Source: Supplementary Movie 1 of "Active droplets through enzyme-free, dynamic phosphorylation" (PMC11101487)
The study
The authors work with a cell-free, enzyme-free chemical system. A histidine-containing peptide (peptide 1, Ac-Tyr(OMe)-Asp-His-Asp-Asp-NH2) is mixed with the polycation R30 (a chain of 30 arginines) and a phosphorylating agent, monoamidophosphate (MAP), as fuel. They ask whether adding and losing phosphate on the histidine can control complex coacervation of the two peptides.

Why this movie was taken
It is part of the basic description of the coacervate droplets. One representative microreactor, a water droplet in perfluorinated oil, is filmed by confocal microscopy about 8.5 h after fuel was added. It contains 20 mM peptide 1, 12.5 mM MAP, 50 mM R30 (as charges) and 200 nM sulforhodamine B, the fluorescent dye marking the coacervates, in 100 mM MOPS, pH 7.5. Single panel; each frame is a maximum projection of a z-stack (planes 1 µm apart), so depth is not visible. Pseudocolour, apparently by intensity (no colour scale given). Printed clock runs 0 to 858 s over 27 frames, about 33 s apart. Scale bar 10 µm.

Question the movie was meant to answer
How do the droplets in one microreactor behave over several minutes, and what does this say about their material state?

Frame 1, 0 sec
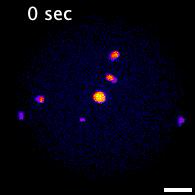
Phosphorylated peptide 1 and R30 have condensed into a few separate coacervate droplets inside one water microreactor about 60 µm wide. MAP transfers phosphate to the histidine imidazole, which adds negative charge to a peptide already carrying three aspartates. The peptide can then bridge the arginine chains strongly enough to separate from solution together with them. The phosphohistidine bond hydrolyses in water, so the peptide should lose this affinity unless fuel restores it. Sulforhodamine B reports where the dense phase is, not how much peptide is phosphorylated.

About 8.5 h after fuelling, some seven bodies concentrate the dye against a very dim surrounding solution, so the two phases still coexist. The largest is round and about 4–5 µm across, as surface tension would make a liquid drop, though a round outline alone does not prove fluidity. Several smaller bodies are two-toned or elongated. They may be touching pairs, but a droplet drifting while the z-stack was acquired would leave the same double image in the projection.

The movie can now test material state: liquid droplets that meet should fuse and relax to spheres, whereas gel-like ones should stick. Slow shrinkage or growth would instead suggest dissolution, ongoing condensation or ripening.

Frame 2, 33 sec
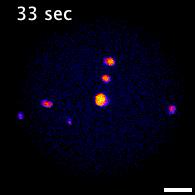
The coacervate droplets are diffusing through the dilute phase, and none has fused. All seven are still present, assuming each is matched to its nearest earlier position. The largest moved only about 1 µm, while the faint small one and the one near the right edge of the microreactor moved about 5 µm. Their directions differ, which argues against the whole microreactor shifting and suggests Brownian motion. Steps of this size are what micron-sized bodies would make in a water-like fluid, so the surrounding solution is probably not a gel. The left-edge droplet hardly moved and may be held near the oil interface.

The dim appendages changed: the middle droplet's tail shrank and the largest gained a faint crescent. This favours drift during the z-stack over touching pairs. The upper and middle droplets came closer in projection, but depth is hidden. With no contact yet, the droplets' own fluidity remains untested. The smallest one lost roughly a third of its dye signal while the right-edge one gained more than that. Movement through the sampled depth could explain both, so dissolution of the smallest is possible but not shown.

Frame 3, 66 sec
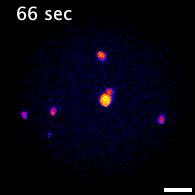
The middle coacervate droplet has reached the largest one, at least in projection, which sets up the first possible fusion. It crossed about 5 µm and now overlaps the large droplet's upper rim as a dimmer, distinct bump. If they are in contact, their dense phases have not yet merged into one sphere. Small liquid coacervates often coalesce within seconds, so this could be contact just before merging, sticking between gel-like bodies, or one droplet passing above the other at a different depth. The large droplet looks slightly elongated, but drift during the z-stack could do that too.

All seven bodies persist. The faint smallest one travelled farthest, roughly 8–9 µm, and the largest only about 2 µm, broadly the size dependence expected of Brownian motion. The smallest has also faded to about half its brightness at 0 s, so it is either dissolving or leaving the sampled depth. The left-edge droplet moved slightly inward and brightened, probably by drifting relative to the sampled planes, so my suggestion that it is held at the oil interface looks weaker.

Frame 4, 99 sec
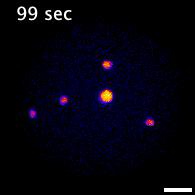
The large coacervate droplet has most likely absorbed the middle one, the first evidence here that the dense phase is liquid. The bump on its rim is gone, and one nearly round body about 5 µm across remains, with no separate middle droplet nearby. If they fused, the peptide–R30 network rearranged and surface tension restored a sphere within 33 s, which a solid or strongly gelled condensate could hardly do. Adding so small a volume should widen the large droplet by less than about 10%, so size cannot confirm the merger, and the small droplet could still be hidden above or below it.

The faintest droplet has also disappeared, leaving five. It had already faded to about half its brightness over the previous 66 s, with no neighbour close, so gradual dissolution or exit from the sampled depth suits it better than sudden fusion.

The survivors among the small droplets all moved inward, by about 3–4 µm each. This could be chance, or dense droplets settling along the microreactor's curved floor; continued convergence would favour settling over Brownian motion alone.

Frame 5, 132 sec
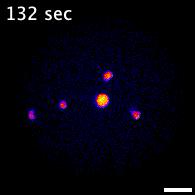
The large droplet still looks like one merged liquid body, which strengthens the case that it absorbed the middle droplet. It moved about 2 µm and stayed round, about 5 µm across, with no second body emerging. A small droplet merely passing above or below would probably have separated from it by now, although one stuck beneath it could still be hidden. The faintest droplet has not reappeared either, and its fate remains open.

All five droplets persist with no clear change in size, so dissolution or ripening is not detectable over this half minute. The upper one moved about 4 µm and now lies about 9 µm from the large droplet, centre to centre. The right-hand one moved about 5 µm inward; its new faint flank is probably drift during the z-stack. The two on the left moved less than 2 µm and no closer to the microreactor's centre, so general settling gains only partial support and Brownian motion still suffices.

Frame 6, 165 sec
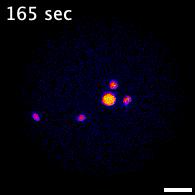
The small coacervate droplets are gathering around the large one, which raises the chance of further fusion, but none has merged yet. The upper droplet moved about 4 µm and now sits roughly 1 µm from the large droplet's edge in projection. The right-hand droplet moved about 6 µm and has a gap of about 2–3 µm. Both keep distinct outlines, so there is no new test of fluidity.

All four small droplets moved toward the middle of the microreactor, the inner left one by about 8 µm, while the large droplet wandered about 2 µm slightly off centre. This convergence gives settling along the curved floor more weight than I allowed last time. Weak flow inside the microreactor or chance remain possible, and the unequal steps suggest Brownian motion still contributes.

The large droplet is still round and about 5 µm across. The inner left droplet's dimming is probably drift relative to the sampled planes, since slight fading alone cannot establish dissolution.

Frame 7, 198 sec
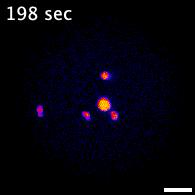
The coacervate droplets are still wandering, and coming close has not committed any of them to merging. The upper droplet, which seemed about 1 µm from the large one's edge, moved some 4–5 µm and now lies about 10 µm away, centre to centre. It therefore had not stuck to the large droplet, and may have been at a different depth. The right-hand droplet moved about 7 µm around to the large droplet's lower right and now sits roughly 1 µm from its edge. It keeps its own outline, so fusion is not shown.

The other three small droplets each came about 2 µm closer to the microreactor's centre, so the settling argument survives the upper droplet's retreat: an inward bias with Brownian steps large enough to reverse it for one droplet. The large droplet remains round and moved only about 2–3 µm.

The inner left droplet brightened again, which supports drift through the sampled planes over dissolution. The left-edge droplet's double image probably reflects motion during the z-stack, although a touching pair cannot be excluded. All five droplets persist.

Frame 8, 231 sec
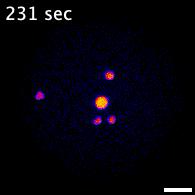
The right-hand coacervate droplet has separated from the large one without fusing, so apparent closeness again did not mean attachment. It moved nearly 2 µm, and the gap to the large droplet's edge widened from about 1 µm to roughly 3 µm in projection. The two may have been at different depths, or may simply not have touched, so this does not count against a liquid dense phase.

The inner left droplet travelled about 4–5 µm and now lies beneath the large droplet, about 5 µm from the right-hand one, centre to centre. The left-edge droplet moved about 5 µm around the microreactor's centre rather than toward it. No small droplet gained ground inward in this interval, but both lower ones stay within about 9 µm of the centre after starting 20–30 µm from it. One pause of this kind therefore says little against settling.

The left-edge droplet's double image has become one compact, roughly triangular spot, supporting motion during the z-stack over a touching pair. All five droplets persist without convincing growth or shrinkage.

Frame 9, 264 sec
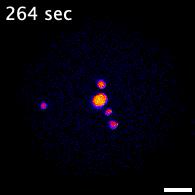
The coacervate droplets have drawn closer around the large one again, but all five remain and no dense phases have merged. The upper droplet moved about 4 µm back toward the large droplet, leaving a gap of roughly 1 µm in projection. One of the two lower droplets lies about as close on the other side. Those two are hard to tell apart: the shortest paths have the inner left droplet crossing about 5 µm and the right-hand one moving about 2 µm, but a swap is possible.

The large droplet looks slightly wider and elongated, with a faint fringe. With no droplet missing to account for a merger, drift during the z-stack is the likelier cause, rather than growth or fusion. The left-edge droplet moved nearly 4 µm and is now a smaller, compact spot, so its triangular outline was probably motion too; its smaller size alone does not show dissolution.

Repeated approach and retreat fits Brownian encounters. Superimposed on it, all four small droplets have come inward by about 8–20 µm since 0 s, more than free wandering readily gives. Dense droplets settling along the curved floor would crowd together like this, although depth is not visible.

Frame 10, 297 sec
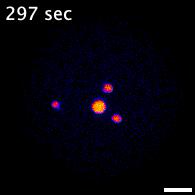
The coacervate droplets have probably fused a second time, since only four remain and one round body has replaced the lower pair. The two lower droplets were about 5 µm apart, centre to centre. The survivor lies roughly 2–4 µm from both earlier positions and is compact. If they merged, peptide and R30 mixed and relaxed to a near-sphere within 33 s, again as expected of a liquid dense phase. The survivor is about a quarter brighter than either partner and about a tenth wider than the bigger one, close to the roughly 15% that conserved volume predicts. The width alone is within measurement scatter. The large droplet moved about 2 µm toward the pair and could instead have absorbed the smaller one, or that one could be hidden behind it, but it did not widen and the survivor's gain would then be unexplained. Dissolution is less likely, as the other droplets are not shrinking.

The large droplet is round again at about 5 µm, which supports motion as the cause of its earlier elongation. The upper droplet again withdrew without merging, leaving a gap of nearly 3 µm, while the left-edge one moved about 4–5 µm inward.

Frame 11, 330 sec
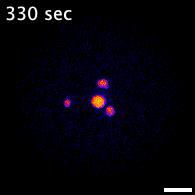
The four remaining coacervate droplets have gathered more tightly without merging, and the second fusion now looks more secure. No fifth body appeared when the large droplet moved about 2 µm and the lower one about 3.5 µm, so a partner merely hidden by either would probably have been exposed, although one stuck above or below remains possible.

The lower droplet now sits roughly 1 µm from the large one's edge in projection and keeps its own outline. The left droplet came about 4 µm inward, narrowing its distance to the large one from about 15 to 11 µm, centre to centre.

The large, upper and lower droplets shifted partly in the same direction, so weak internal flow or slight microreactor drift may be adding to Brownian motion. Since all three small droplets also closed on the large one, an inward bias such as settling regains some support. The upper and lower droplets' dim flanks trail their movement, as drift during the z-stack would produce. Neither dissolution nor growth is evident.

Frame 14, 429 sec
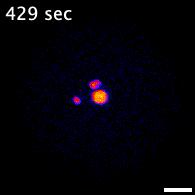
The coacervate droplets have most likely fused a third time, and this is the clearest case so far because the large body grew as its neighbour vanished. Early in the interval the lower droplet, about 1 µm from its edge, disappeared while the large one shifted about 2 µm toward it. The large droplet went from about 5 to nearly 6 µm across, has kept that width since, and is round. Peptide and R30 from both bodies therefore probably mixed and relaxed to a sphere within 33 s, as a liquid would. Volume conservation predicts somewhat less widening, but blur makes these diameters uncertain.

Three droplets remain. The upper one reached the large droplet's rim in projection, drew back about 1 µm, then returned without merging. A depth difference could explain this, as could a contact that does not always lead to fusion. Its elongation may be motion during the z-stack. The left droplet wandered to about 8 µm from the large one, centre to centre, without clear shrinkage, so coalescence rather than dissolution best explains the falling count.

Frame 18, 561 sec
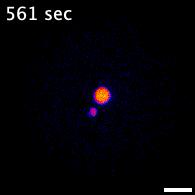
The coacervate droplets have most likely fused a fourth time: within 33 s of the previous frame, the upper droplet vanished from the large one's rim and left a single round body. The earlier approaches and retreats therefore did not mean these two were unable to merge. Peptide and R30 again appear to mix and relax quickly, as in a liquid. Volume conservation predicts only about 4–5% widening. The large droplet did widen by about that much, to a visible outline near 6 µm, though this is close to the measurement scatter. It then drifted about 2 µm without exposing a hidden partner.

The last small droplet moved around to the large one's lower left, came within roughly 1 µm of its rim in projection, then drew back to a gap of about 2 µm. It probably either lay at another depth or never made contact. It has dimmed by about a fifth since 429 s. The large droplet and the surrounding solution have been dimming throughout as well, so dye bleaching probably contributes. The small droplet lost a larger share than the large one, however, so motion during the z-stack, suggested by its faint flank, or slight shrinkage by dissolution or ripening is also possible.

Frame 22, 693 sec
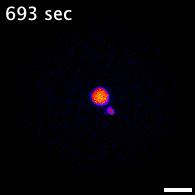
The last small coacervate droplet has wandered around the large one without fusing, so nearness alone still does not ensure coalescence. It passed from the large droplet's lower left to its lower right. For roughly half a minute on the way it lay within about 1 µm of the rim in projection, their blurred edges meeting, then separated to a gap of 1–2 µm. It either never made true contact or met a thin solution film that had not drained. This does not undo the earlier evidence for a liquid dense phase.

Its centre stayed about 5–7 µm from the large droplet's for over two minutes, and both remained near the middle of the microreactor. The large droplet has kept within about 4 µm of that point since the start, which gives settling toward a shared low point new support, though chance or weak attraction could do the same.

Both droplets and the solution keep dimming, as bleaching would cause. The large droplet remains round but has widened by roughly 5%, to about 6.5 µm, with no partner lost in this interval. This rules out visible net dissolution. It could reflect uptake of material, swelling of the dense phase or flattening on the floor. Motion blurs the small one too much to judge ripening.

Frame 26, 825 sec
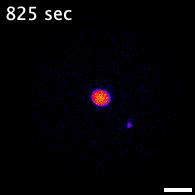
The last small coacervate droplet has escaped the large one's neighbourhood, so their long companionship was not a lasting attachment. It stayed within about 1–2 µm of the rim in projection while swinging from the lower right to the upper right. It then passed back below and wandered outward to about 14 µm, centre to centre. Its last three steps, roughly 5–8 µm per 33 s, suit Brownian motion of a micron-sized body in watery solution. The escape argues against attraction holding the pair together. It says less about settling: the floor of a 60 µm sphere rises only about 4 µm at that distance from its lowest point, which thermal motion could let so small a droplet climb, while the large one stayed near the centre.

The small droplet dimmed to about half as it left and now looks smaller, while the large one stayed about 6.5 µm across and lost only about 6% of its brightness. Bleaching that affects both cannot easily explain this difference. Shrinkage through phosphate loss or ripening is possible, and the large droplet could absorb so little material without visibly widening. However, the small droplet's faint tail suggests motion during the z-stack, and it may be leaving the sampled depth, so neither process is established.

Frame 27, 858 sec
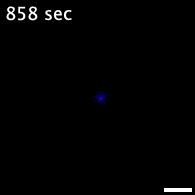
The large coacervate droplet has probably not dissolved, even though nearly all its sulforhodamine B signal vanished within 33 s. What remains is a faint, diffuse glow centred within about half a micrometre of its previous position, as out-of-focus light from an intact droplet would look. The weak signal from the surrounding solution also disappeared, whereas dissolution would release dye and should not darken that phase. Such a sudden collapse also contrasts with several minutes in which the droplet dimmed only gradually and never narrowed for long, and with hours of coexistence after fuelling. An incomplete final z-stack that missed the droplet is the likeliest cause, though a focus shift or loss of illumination is possible.

The last small droplet is no longer visible, but this frame cannot tell whether it fused, dissolved or went undetected. The reliable record therefore ends at 825 s, with seven bodies reduced to two and coalescence the best explanation for most of that loss. Repeated merging and return to a round outline indicate a liquid peptide–R30 phase, without measuring its viscosity or following phosphate turnover.

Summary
MAP phosphorylates the histidine of peptide 1, and the added charge lets the peptide condense with R30 into coacervate droplets. Hydrolysis of the phosphohistidine should reverse this, although the movie does not follow phosphate. About 8.5 h after fuelling, some seven droplets shared one microreactor. The small ones moved up to 8 µm per 33 s (typically 3–5 µm), much as Brownian motion in watery solution would produce; the largest moved only about 1.6 µm and stayed within 4 µm of the centre. A middle droplet overlapped the largest at 66 s and was gone by 99 s, leaving one round body; the faintest faded and disappeared by 99 s, its fate unknown. Two lower droplets probably merged into one wider, brighter body by 297 s. The large droplet then probably absorbed that body between 330 and 363 s, widening from about 5 to nearly 6 µm, and the upper one between 429 and 462 s. From 462 s only the large droplet and a small companion remained, and the latter wandered off by 825 s. Droplets and solution dimmed throughout, probably through bleaching. At 858 s nearly all dye signal vanished, most likely because the final z-stack was incomplete.

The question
Partly. The droplets diffuse, meet and apparently coalesce, and the survivors are round within a 33 s interval, so the dense phase behaves as a liquid rather than a solid or strong gel. The best evidence is 66 to 99 s, where an overlapping neighbour gives way to one round body, and 330 to 363 s, where a neighbour's loss accompanies a step in the large droplet's width; 264 to 297 s and 429 to 462 s support it. In related fuel-driven coacervates filmed in similar microreactors, droplets also grew mainly by fusion and showed no major ripening (PMC9400878). No neck or relaxation was caught, and projection hides depth, so each fusion is inferred. The movie measures neither viscosity nor surface tension, and 858 s should not be read as dissolution.

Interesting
First, droplets often came within about 1 µm in projection and parted, and the upper one reached the large droplet's rim at 363 s, drew back and returned by 429 s before its loss. Depth differences are the likeliest reason, but surface charge or a slowly draining water film might delay fusion. Confidence is low; fast 3D imaging, zeta potential and varied salt would test it.

Second, the four surviving small droplets started about 17–31 µm from the microreactor's centre and all came within about 20 µm or less by 264 s, three of them within 10 µm. Those remaining at 429 s lay within about 8 µm, a convergence that free wandering with these step sizes would rarely give. Settling along the curved floor, as described for dense coacervates in such microreactors (PMC9400878), would explain it, would speed coalescence and would confine the heaviest droplet most. The last droplet's late escape is compatible, since a small droplet weighs little. It is odd that settling should still be under way after 8.5 h; recent handling may have stirred the droplets, which is a guess. Confidence is moderate; 3D tracking across many microreactors, with density matching, would test it.

Third, the last small droplet faded faster than the large one and seemed to shrink by 825 s, while the large one widened by about a tenth after 462 s although no partner vanished. Even the whole small droplet holds too little volume to account for that. Uptake from solution, swelling as phosphate is lost, or flattening on the floor are possible, and the small droplet may simply have left the sampled depth. Confidence is low; volume tracking in complete z-stacks with a bleaching control, parallel ³¹P NMR and added fuel could separate these.

